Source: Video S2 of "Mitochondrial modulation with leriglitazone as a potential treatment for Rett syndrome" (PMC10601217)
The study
The authors examine the shape, dynamics and energy function of mitochondria in primary skin fibroblasts from Rett syndrome patients (MECP2 mutations) and healthy controls, and in brain areas of female Mecp2-mutant mice. They also test leriglitazone, a drug that activates PPARγ.

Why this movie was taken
It is the Rett patient example in a set of three live recordings; the others show control fibroblasts and leriglitazone-treated Rett fibroblasts. The cells here are Rett fibroblasts, with no drug mentioned; which patient line is not stated. Living cells were stained with MitoTracker Green, which labels mitochondria (shown in grey/white), and filmed on a confocal microscope with a 63x oil objective under culture conditions. Single panel, 165 frames about 0.73 s apart, for about 2 min. A clock and a progress bar are at top left. Scale bar (bottom right) 10 µm. Fusion and fission events per track were counted with the Mitometer software.

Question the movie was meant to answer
How do mitochondria in Rett fibroblasts behave over two minutes, including any fusion or fission, for comparison with the other recordings?

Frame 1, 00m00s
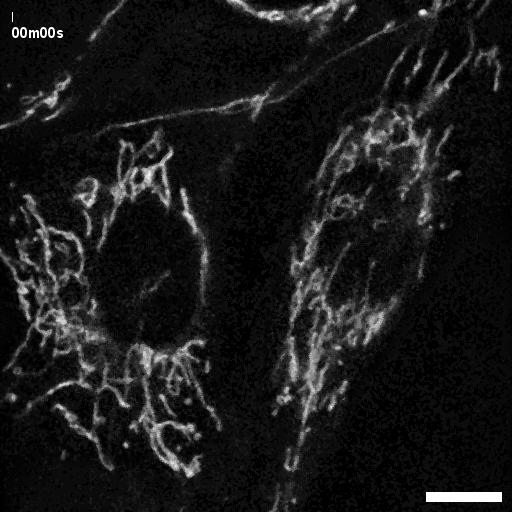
These skin fibroblasts carry MECP2 mutations, which alter a chromatin-binding regulator of transcription, so any effect on mitochondria is probably indirect. In fibroblasts generally, mitochondria form a network that is constantly remodelled: mitofusins join outer membranes, OPA1 joins inner ones, DRP1 constricts and divides tubules, and motors carry them along microtubules. Fusion lets mitochondria share contents, while fission frees pieces for transport or removal. MitoTracker Green reports mitochondrial mass and shape more than membrane potential, so the movie tests how these Rett mitochondria move, join and divide over two minutes, not how well they respire.

At the start, the network is mostly tubular rather than fragmented. In the rounder cell, long, curved and apparently branched tubules crowd around the unstained nucleus and extend toward the periphery with free ends; there are some loops and only a few isolated dots. The spindle-shaped neighbour packs its mitochondria along its long axis and around its nucleus, probably following its microtubules, and a very long, thin mitochondrial strand runs along what is likely a process of another cell. Where tubules cross, one optical section cannot separate true junctions from overlap, and a single frame shows neither fusion and fission rates nor a Rett-specific defect.

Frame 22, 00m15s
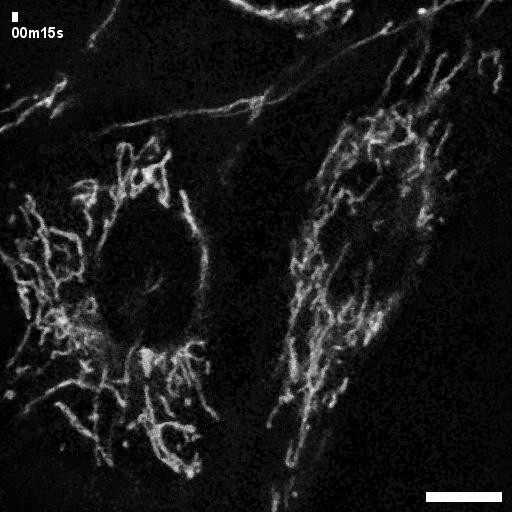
Over fifteen seconds the network keeps its tubular layout while individual mitochondria are remodelled, so local pulling and membrane remodelling seem to dominate over wholesale fragmentation. The clearest change is in the spindle-shaped cell: a coiled mitochondrion beside or over the nucleus first sends out a thin arm, which lengthens by almost 3 µm in the first 4 s. The coil holds its shape until about 0:08, then opens by about 0:11 into a kinked tubule. Kinesin or dynein pulling the arm along a microtubule, with the coil unwinding afterwards, would fit this order, as in the thin tubules that motors draw out in other cells. Near this cell's tapering end, a short group of mitochondria also extends a tubule outward.

In the rounder cell, a tubule below the nucleus that looked continuous with a bright perinuclear cluster separates from it within about 2 s, and the gap persists. This is a candidate fission, probably DRP1-driven if real, but a linking segment could have left the focal plane, or the two may only have been touching. Nearby, from about 0:08, the blunt end of a branched tubule begins to put out a thin, faint tubule. Most neighbours merely bend or shift slightly, and no fusion is clear.

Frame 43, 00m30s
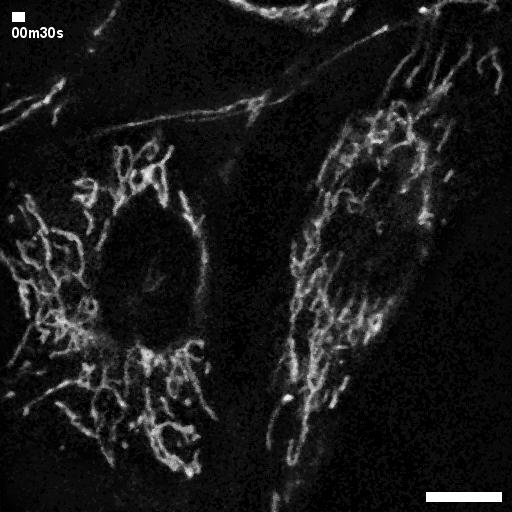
In the rounder cell, motors probably draw a new thin tubule out of a mitochondrion. Below the nucleus, the blunt end of a branched tubule keeps sending out a faint extension, which gains about 3 µm between 0:15 and 0:30, toward the tip of a neighbouring tubule. Its end advances steadily at roughly 0.2 µm/s, which fits slow pulling along a microtubule better than a focus change, in which the whole length would be expected to appear together.

Near the tapering end of the spindle-shaped cell, another mitochondrion extends its free end outward by 2–3 µm, mostly by about 25 s, becoming a long, curved tubule. Its other end forms a bright swelling now set apart from nearby mitochondria. Kinesin pulling the free end, with the rear held back, would explain this; detachment by DRP1-driven fission is possible, but an earlier true connection is uncertain.

In the rounder cell, the gap below the perinuclear cluster persists. Beside it, a tubule whose upper end had pointed straight over the nucleus at 0:15 bends back to touch the cluster, as it did at the start, so this contact comes and goes and is not evidence of fusion. A short spur appears on the long tubule flanking the nucleus, perhaps a motor-pulled branch. No wave of fragmentation accompanies these changes.

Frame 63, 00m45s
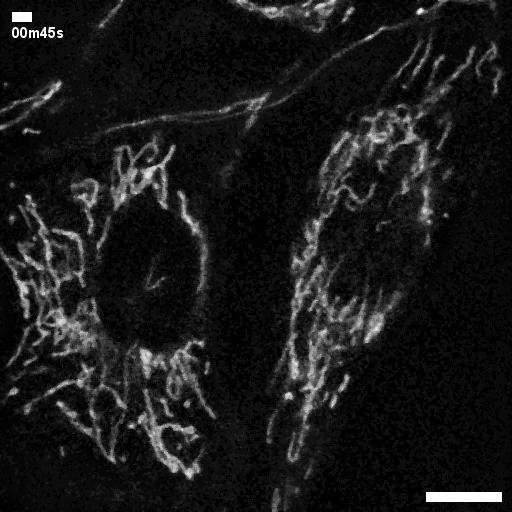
Tubules keep reaching out, touching neighbours and sometimes pulling back. In the rounder cell, the thin tubule drawn from the blunt end below the nucleus continues at about 0.2 µm/s and meets the tip of its neighbour at about 0:40, so the two now form a V that points outward. Tip-to-tip fusion could follow such growth, but contact alone does not show it.

Beside the nucleus, the lower arm of an arched tubule spans the space to a small perinuclear ring at about 0:30–0:33, then is short again by 0:35, leaving a free end and a gap. The same arm had reached toward that ring in the first ten seconds and lost contact, so reversible extension, or tilting out of focus, is a better reading than fission. A V-shaped mitochondrion also sharpens over or under the nucleus nearby.

In the spindle-shaped cell, the curved tubule near the tapering end looks thinned next to its bright swelling, a weak fission candidate. The kinked tubule over the nucleus bends into a wave, probably under motor or cytoskeletal forces.

In the long process, the strand's faint stretch fills in and it now looks continuous. This could be end-to-end fusion, but refocusing or overlap is equally plausible. Neither network fragments.

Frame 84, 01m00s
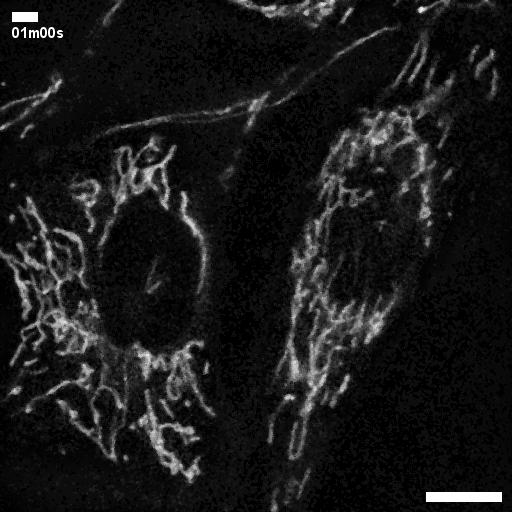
A mitochondrial tubule in the spindle-shaped cell's broader extension is cut in two, probably by DRP1-driven fission. At 0:45 it runs unbroken to its outer end; at 0:46 it narrows and breaks, and within about 1.5 s the break falls to background. Both pieces stay sharp on either side and the gap widens to about 2 µm by 1:00, mainly because the stump on the nuclear side draws back. That recoil suggests the tubule was under tension, and makes a simple tilt out of focus unlikely. In the same region, a bent mitochondrion parts into an angled piece and a short rod, with a clear gap by about 0:50.

Over this cell's nucleus, the wavy tubule folds up and draws toward the flanking bundle, mostly in the last 8 s, ending as a compact, knobbly and perhaps branched form. Loss of pull on its free end, or dynein-driven retraction, could explain this. Nearby, a hook-like tubule below the perinuclear cluster gives way within a few seconds to a small, separate mitochondrion, which persists and turns over the nucleus: another candidate fission.

The curved tubule near the tapering end again looks joined to its swelling, so its suspected fission was probably a thinned or defocused neck. The strand in the long process stays faintly continuous.

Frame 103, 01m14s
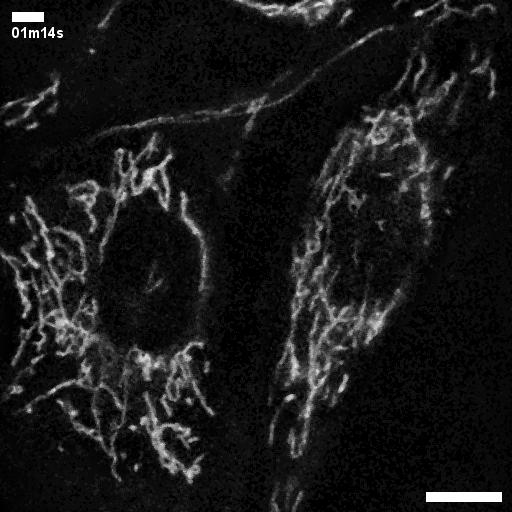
In the rounder cell, motors probably pull out one mitochondrion and carry another. Below the nucleus, the tip where two tubules meet in a V sends out a thin tail between about 1:02 and 1:06; it gains roughly 2 µm at about 0.6 µm/s, then persists. This fits the KIF5B-driven thin tubules that extend rapidly from mitochondria in other cells [PMC7478960]. The bright tip disappears as the tail forms, and the tail lies in line with the thinner of the two tubules. Existing membrane may have been stretched, or that tubule may simply have slid past its neighbour's end.

At about 1:03, a small round mitochondrion appears at the side of the thick curved tubule nearby. It travels almost 3 µm toward the tail in about 2 s, near 1.3 µm/s, and stops beside another round mitochondrion. That speed fits motor transport. It could have budded off by fission, but it may equally have passed from beneath the thick tubule, since no neck is seen.

In the spindle-shaped cell, the folded mitochondrion over the nucleus stays compact. The rod in the broader extension closes its gap with the angled piece beside it, and the two touch by about 1:14. The curved tubule near the tapering end keeps a faint link to its swelling. Both networks remain tubular.

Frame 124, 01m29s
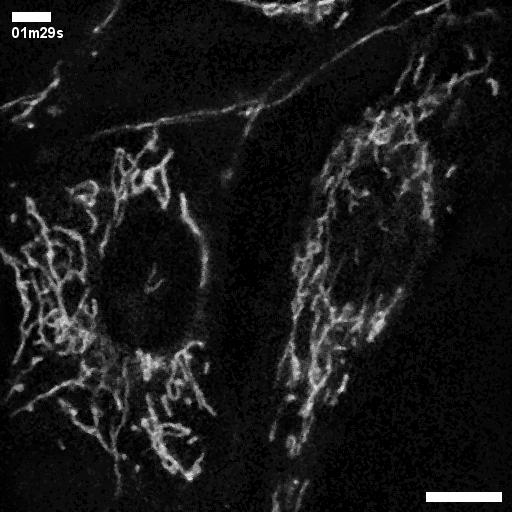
In the spindle-shaped cell's broader extension, the stump left by the earlier cut appears to gain a new partner. The angled mitochondrion and the short rod, separated by a gap for much of the preceding half-minute, form a hook while in contact until about 1:17. The rod comes away again by about 1:20 and rounds up; because the contact was recent, this may be two mitochondria parting and not fission. The angled piece then lies end to end with the stump; their gap narrows by 1:24, and by about 1:26 they look like one tubule, still continuous at 1:29. Mitofusin- and OPA1-mediated fusion would fit, making this the clearest fission-then-fusion sequence so far, but one dye cannot show mixing of contents.

On the long strand in the thin process, a side arm that had crept outward by about 2 µm since the start meets a fainter mitochondrion lying farther along its path at about 1:16–1:20. End-to-end fusion is possible, though both are close to the focal limit.

Near the tapering end, a hairpin-shaped mitochondrion coils its free arm into a ring. Over the nucleus, the small separate mitochondrion keeps turning almost in place, while the compact one re-extends short arms. In the rounder cell, the tail lengthens by roughly another 2 µm, supporting continued pulling. Neither network fragments.

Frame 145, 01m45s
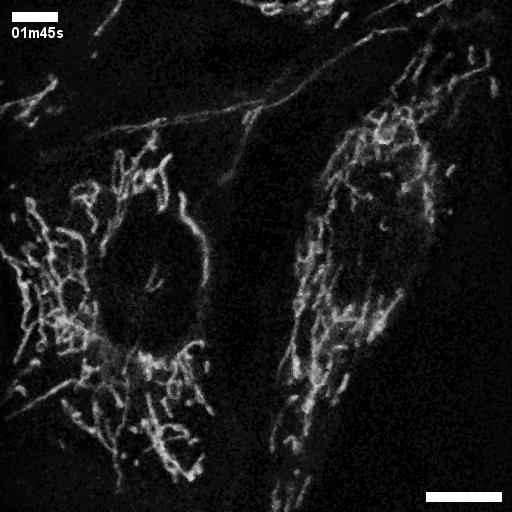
Mitochondria in the rounder cell extend and retract a thin tubule within seconds. Below the nucleus, one emerges from the side of the thick curved tubule at about 1:35, reaches roughly 3 µm by 1:41, then withdraws, with only a stub left by 1:45. It arises close to where the small round mitochondrion appeared earlier, so motors may engage repeatedly at this spot. In other cells, KIF5B-driven tubules are likewise rapidly extended and retracted [PMC7478960]; here the pull was probably lost before the tip made a lasting junction.

Beside the nucleus, the arched tubule's lower arm and a tubule rising from the perinuclear cluster meet almost tip to tip. By 1:45 they border a nearly closed ring with their neighbours. Fusion would explain this, but contact or overlap in one optical section could look the same, and this arm has lost contact before. The drawn-out tail no longer lengthens, so its pulling force has probably stalled or met resistance.

Over the spindle-shaped cell's nucleus, the compact mitochondrion unfolds again into a longer, curved form with arms, strengthening the case for reversible folding rather than fragmentation. In the broader extension, the newly joined tubule stays continuous and the rod beside it re-elongates but remains apart. Near the tapering end, the link between the curved tubule and its swelling is fainter than before. Both networks stay tubular.

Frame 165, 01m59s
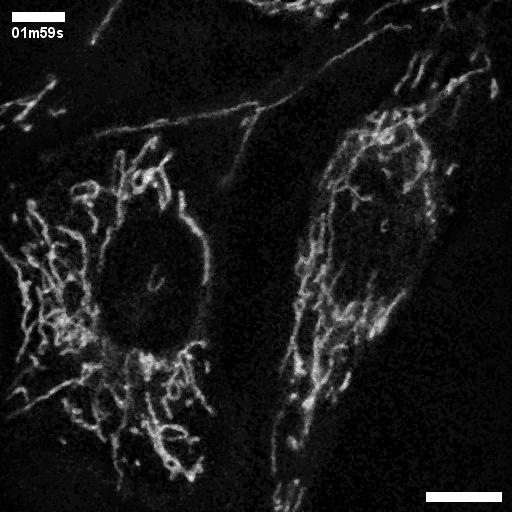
In the rounder cell, the junction behind the drawn-out tail comes apart. Below the nucleus, one of the two converging tubules still reaches the tail at about 1:47. By 1:50 its end lies beside the tail with a gap that lasts to 1:59, while the tail stays in line with the thinner tubule. This could be DRP1-driven fission under tension, but the thinner tubule had grown out to meet the other one, so the two may only have been touching. Close by, the thick tubule re-extends its thin side tubule by about 3 µm at 1:48; its tip touches a small round mitochondrion, then retracts by about 1:53 without carrying it along. Contact here therefore did not lead to a lasting join.

In the spindle-shaped cell, the curved tubule near the tapering end reaches roughly 3 µm further outward, probably through renewed motor pulling, while its link to the swelling fades almost to background. That is a late candidate fission, or a neck stretched too thin to see. In the broader extension, the piece cut off earlier bends toward the end of the newly joined tubule, and the two seem to meet at about 1:53–1:56; by 1:59 the contact is uncertain. The short rod remains separate.

Over two minutes, these Rett mitochondria remain mobile and tubular, with scattered candidate fissions and fusions. One recording cannot say whether their rates are abnormal; that needs tracking against controls.

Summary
In fibroblasts, motors move mitochondria along microtubules, mitofusins and OPA1 join them, and DRP1 divides them. MitoTracker Green shows their shape here, not their respiration. In both main cells the mitochondria stayed mostly tubular for two minutes, with changes confined to single tubules. Over the spindle-shaped cell's nucleus, a coiled mitochondrion extended an arm by 0:04, opened at 0:08–0:11, folded by 1:00 and unfolded again by 1:45. Near that cell's tapering end, a tubule extended 2–3 µm, mostly by 0:25, and a further 3 µm by 1:59. In the rounder cell, a thin tubule grew from a blunt end below the nucleus at about 0.2 µm/s from 0:08 and met a neighbour at about 0:40; from that tip a tail shot out at about 0.6 µm/s at 1:02–1:06, and the neighbour came away by 1:50. Nearby, a small mitochondrion ran almost 3 µm at 1:03, and a thin side tubule extended and retracted twice after 1:35. The clearest fission was in the spindle-shaped cell's broader extension at 0:46, where a tubule broke and its stump recoiled; that stump seemed to join another mitochondrion at about 1:26. Several other gaps and contacts came and went.

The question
The movie answers this partly. It clearly shows mobile, tubular mitochondria in these Rett fibroblasts that bend, fold, extend and retract, without wholesale fragmentation (compare 0:00, 1:00 and 1:59). Fusion and fission remain candidates of unequal strength. The break at 0:46 is the best, because both pieces stayed sharp as the gap opened; the join of its stump at 1:26 is next. The separation from the tail after 1:50 and the side arm's contact on the long strand at 1:16–1:20 are weaker. The lost arch beside the rounder cell's nucleus is better read as a tubule that touches and withdraws. A single optical section cannot exclude overlap, and one dye cannot show mixing of contents. I made no systematic count, so I cannot give rates. In the control and leriglitazone recordings mitochondria are also mostly tubular, but with one field each and different cell shapes and mitochondrial densities, no difference can be attributed to Rett or the drug without the per-track analysis.

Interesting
1. The tubule cut at 0:46 recoiled, and the tail's junction came apart after pulling. Tension may help divide mitochondria: in other cells, pulling forces draw out thin tubules and drive DRP1- and MFF-dependent fission [PMC10998583]. I am fairly confident of the first break but unsure of its cause, and less sure of the second. Imaging DRP1 and microtubules in fast z-stacks, with kinesin or DRP1 inhibited, would test it.

2. The mitochondrion over the spindle-shaped cell's nucleus folded and unfolded while the small one nearby turned almost in place. Both may be loosely tethered and pushed by cytoskeletal forces. I am confident of the shape changes, less so of the cause, since tilt contributes. Volumetric imaging with microtubule, actin and nuclear-envelope markers, with and without nocodazole, would help.

3. A side arm on the long strand crept outward by about 2 µm, then seemed to join a fainter mitochondrion that lay farther along its path from the start, giving about 10 µm in all by 1:59. End-to-end joining fits better than growth of a new branch. Confidence is moderate because refocusing could also fill the gap. Photoactivating matrix GFP in the strand would show whether the arm shares its contents.

